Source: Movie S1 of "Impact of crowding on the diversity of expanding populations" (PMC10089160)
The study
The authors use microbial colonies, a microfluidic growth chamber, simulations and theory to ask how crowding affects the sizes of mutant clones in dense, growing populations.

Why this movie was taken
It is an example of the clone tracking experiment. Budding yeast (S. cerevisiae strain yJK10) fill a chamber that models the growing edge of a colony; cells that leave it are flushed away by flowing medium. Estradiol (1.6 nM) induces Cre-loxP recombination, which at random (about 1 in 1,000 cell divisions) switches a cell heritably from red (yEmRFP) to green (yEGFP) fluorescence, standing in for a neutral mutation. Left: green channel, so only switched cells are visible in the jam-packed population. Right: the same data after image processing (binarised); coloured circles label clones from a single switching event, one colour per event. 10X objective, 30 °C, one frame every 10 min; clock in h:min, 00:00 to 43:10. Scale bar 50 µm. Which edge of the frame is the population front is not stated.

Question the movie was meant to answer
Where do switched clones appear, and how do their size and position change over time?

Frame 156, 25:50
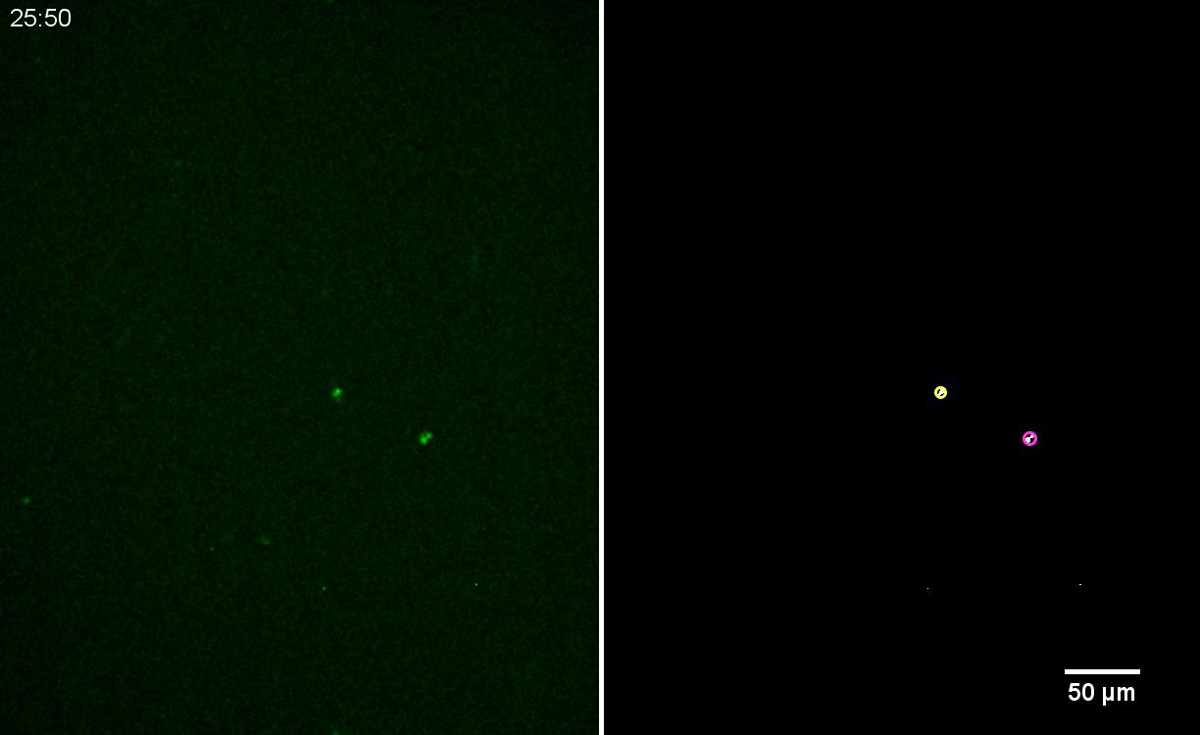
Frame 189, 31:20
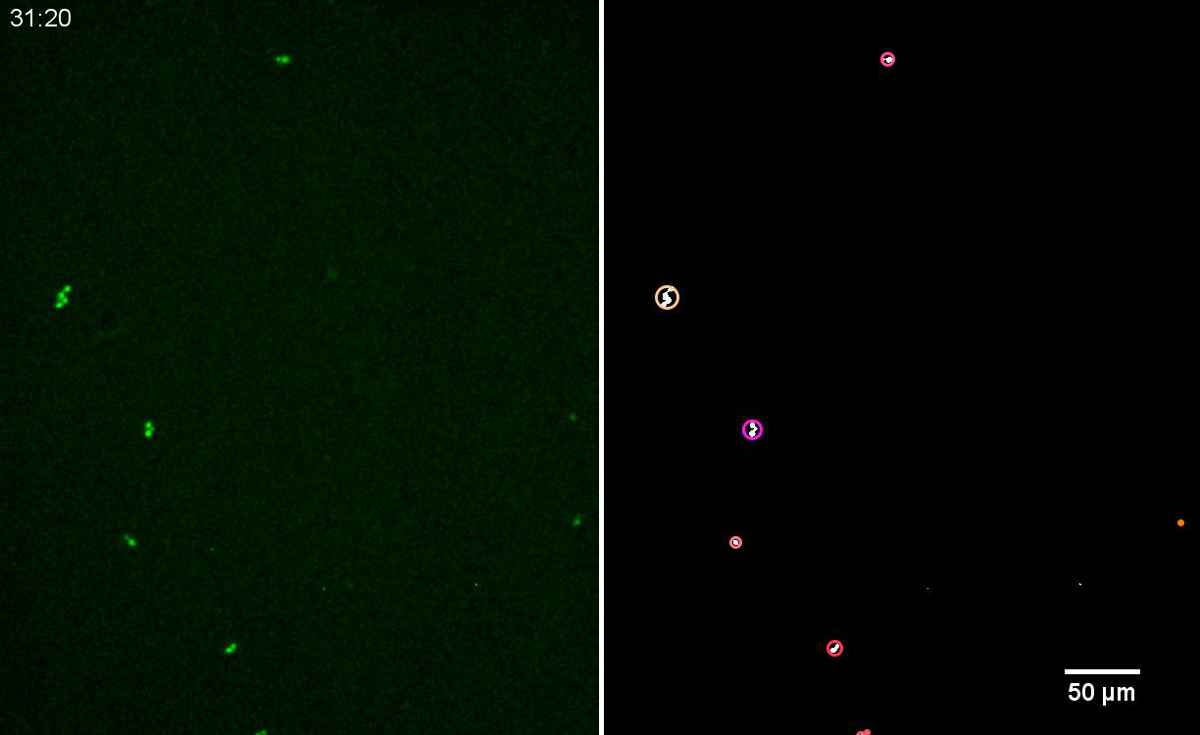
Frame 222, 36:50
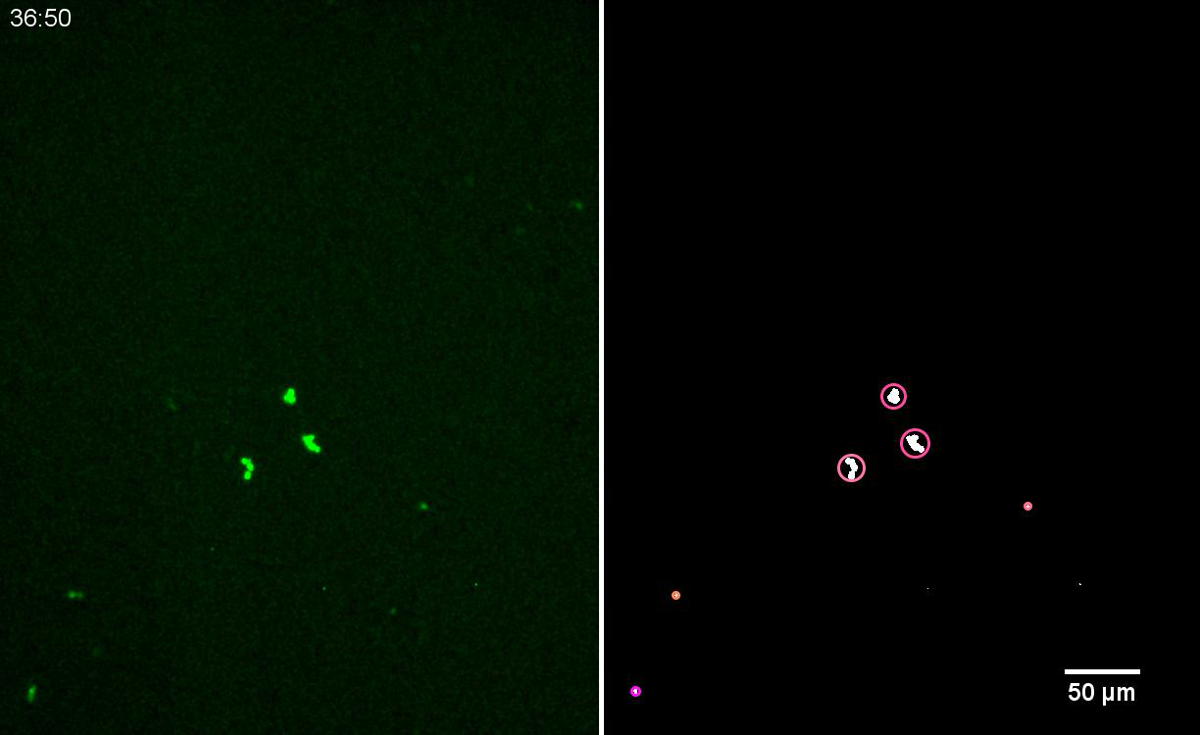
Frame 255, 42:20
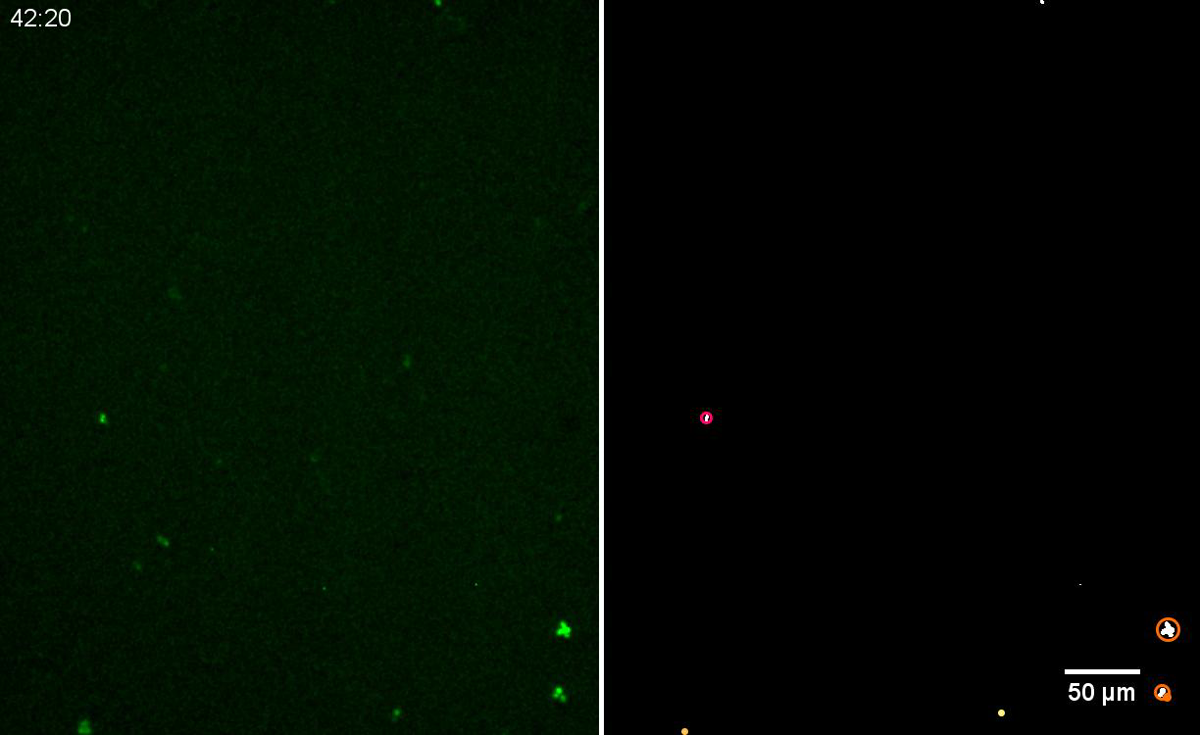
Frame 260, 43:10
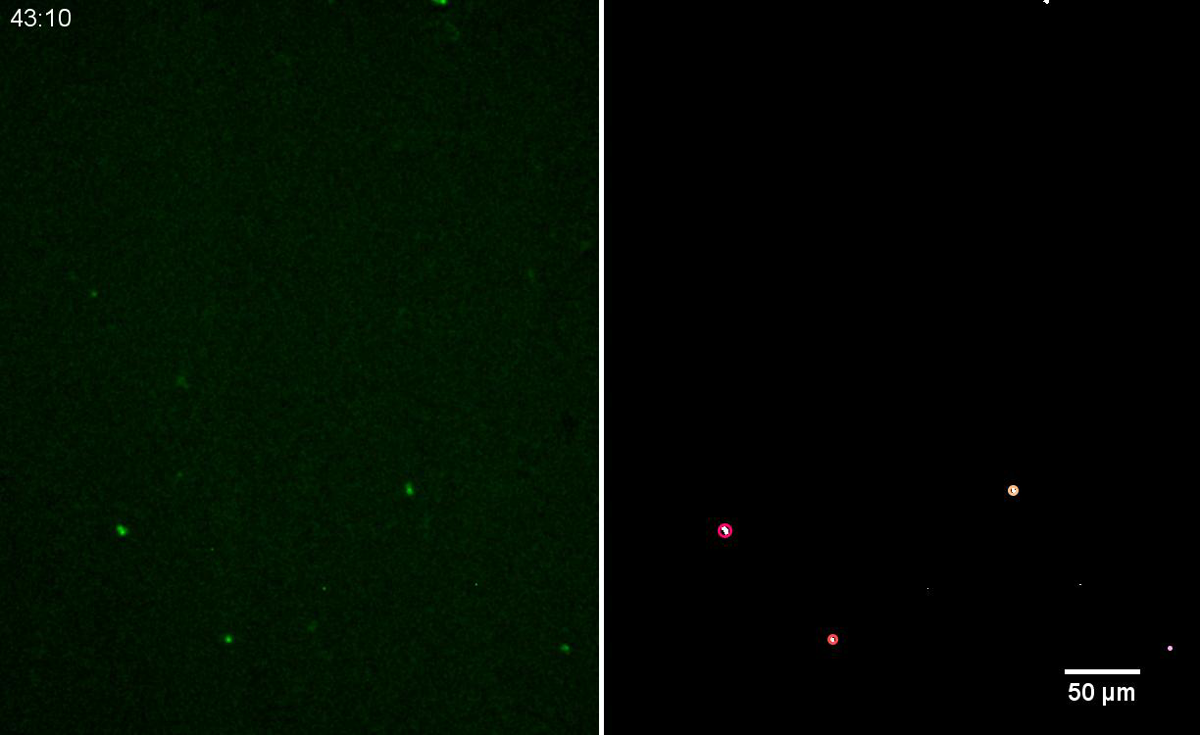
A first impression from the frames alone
A stalled lineage is overtaken by one that started behind it, so depth alone does not set exit order or clone size. Seen: at 39:20 the far-side clone lies about 30 µm downstream of the leading small clone on the opposite side. By 41:50 that clone's lineage is downstream of both far-side clusters. The notes record that the far-side clone slowed below 20 µm/h beside a dark patch, that one half slipped past first (gap about 9 to 32 µm), and that the clone kept gaining area. Two small clones near the exit were also held up at 35:50-37:50, near another dark patch, and the more downstream one enlarged. Inference: local obstacles, perhaps dead cells, debris or trapped bubbles, create pockets of long residence away from the back. A neutral clone could become large there by being sheltered. This adds a second source of large clones to birth depth and would broaden the size distribution beyond that expected from smooth flow.

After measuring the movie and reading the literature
Stuck spots delay yeast clones without enlarging them
In one packed yeast chamber, two fixed dark spots coincided with slower movement of the cells coming towards them, and one clone was held back over an hour and overtaken, but it grew no more than clones that had passed the same wall before the spot was there.

The claim that sheltered clones become large did not survive its test, so it comes first. The held-up clone multiplied its area 3.86-fold over a fixed stretch of chamber. Two clones that came down the same wall before the dark patch existed gained 4.58- and 3.32-fold, and the one clone that passed beside an earlier patch gained 2.27, about the chamber median. So 0 of 2 patch-passing clones were larger than their comparators. Wall-side clones seem to gain more whether or not a patch is there. One point favours shelter: among clones that were already sizeable, the held-up one gained most of 16, but I chose that cut afterwards.

The delay is better supported. Cells in this chamber divide and push one another towards the exit. At 39:20 the far-side clone led the opposite clones by 29 and 13 µm; at 41:50 both were ahead of both its halves. It needed 27 frames for a stretch that its two predecessors covered in 19 and 20, a loss of over an hour.

A fixed dark spot appeared there near frame 211. The faint texture of unswitched cells shows the flow around it: just upstream, speed was steady at 68-76 µm/h through five earlier windows, then 44-48, while the chamber centre kept its pace. An earlier spot on the left came and went, with 68 µm/h before, 32 during and 64 after. Background slowing is thus seen at 2 of 2 strong spots. Tracked clones agree but are few: one at each, at 0.51 and 0.75 of expected speed, against 1.02 and 1.03 without.

Some measurements cut the other way. The slow zone reaches about 150 µm upstream, and the left wall also slowed in periods without a strong spot beside it, so part of the slowing may be a wall effect drifting with time. Near the exit the comparison rests on three tracks.

Cause is untested: there is no brightfield, and spot and slowing begin within the same window. A green object that sat on the left site for almost two hours and then left without enlarging suggests a non-growing cell, in one case.

The paper does not report this. Its velocity figure pools position and time in one band, and its size plots scatter broadly. The nearest paper opened studies obstacles at advancing phage fronts. What is left as new is modest: one movie in which a lodged spot coincides with delayed, reordered clones behind a front. Built-in posts in replicate chambers would test it.

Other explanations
1. Wall slowing, steady or drifting in time: walls are slower than the centre and the left wall slowed late without a strong patch beside it. Steady friction cannot give the step at frame 211 or the 0.51 ratio, but drift may supply part. 0.12 as main cause.
2. Patch is a consequence of a local jam or local death: onset agrees only within one window (~20 frames), order unresolved. 0.1, overlapping with the main explanation.
3. Chamber-wide pause: centre at y=345 was 92-100 µm/h before and 96, 92 during. 0.01.
4. Optical blemish or fixed-pattern bias: tiles touching a patch do lock to zero (left column y=300 in a check gives 4 and 0) and are not used; tiles clear of it and tracked clones still slow. 0.03.
5. For size: wall-side clones gain more with or without a patch (4.58, 3.32, 3.86 at x>550). Likely reading, 0.7. Scatter of small numbers 0.2; a real shelter gain 0.1. For shelter: among clones of starting area at least 120 px that grew, the far clone's gain is the highest of 16 (next 3.32), but this cut was chosen after the fact, and the 3.32 clone is from the same wall.

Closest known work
Nearest opened: PMC4690605 (passages by keyword; abstract): isolated obstacles distort advancing phage T7 fronts and amplify drift. Same: one obstacle alters neutral lineage fate. Differs: advancing front on an E. coli lawn, no pushing flow behind a front.
PMC6513619 (passages): rough substrate pins parts of a colony front, favouring lucky lineages. Same: local slowing adds chance. Differs: surfing clones on a patterned surface.
PMC10089160 (source): same experiment, no obstacle.
PMC12173482, PMC10718426: title and abstract only; hotspot patches at fronts; expulsion in one-dimensional microchannels.
Left as new: a spontaneous pinned spot delaying and reordering clones in growth-driven flow behind a front, in one movie. No match in searches 20, 24, 25, 32, limited to the openly licensed part.

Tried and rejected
Repeated frames: none. Correlation on tiles containing a patch locks to zero: discarded. One script returned nothing; rewritten. Mirror site on the left wall, same time: ratio 0.93, mild. Earlier in this session I compared the far clone with one opposite-side clone only and got a 1.2-1.3-fold size gain; the proper same-column comparison removes it. Area doubling of 3.2 h upstream and 1.96 h after is kept as a measurement only; growth slowing, compression and thresholding are not separable. Automatic following in a check has faults: 34 clones followed to y=575, 9 shrank (faint or lost pieces) and one gain of 8.56 is probably a merged neighbour; all are listed in that call. An earlier 60-80 µm estimate of the slow zone was too narrow.

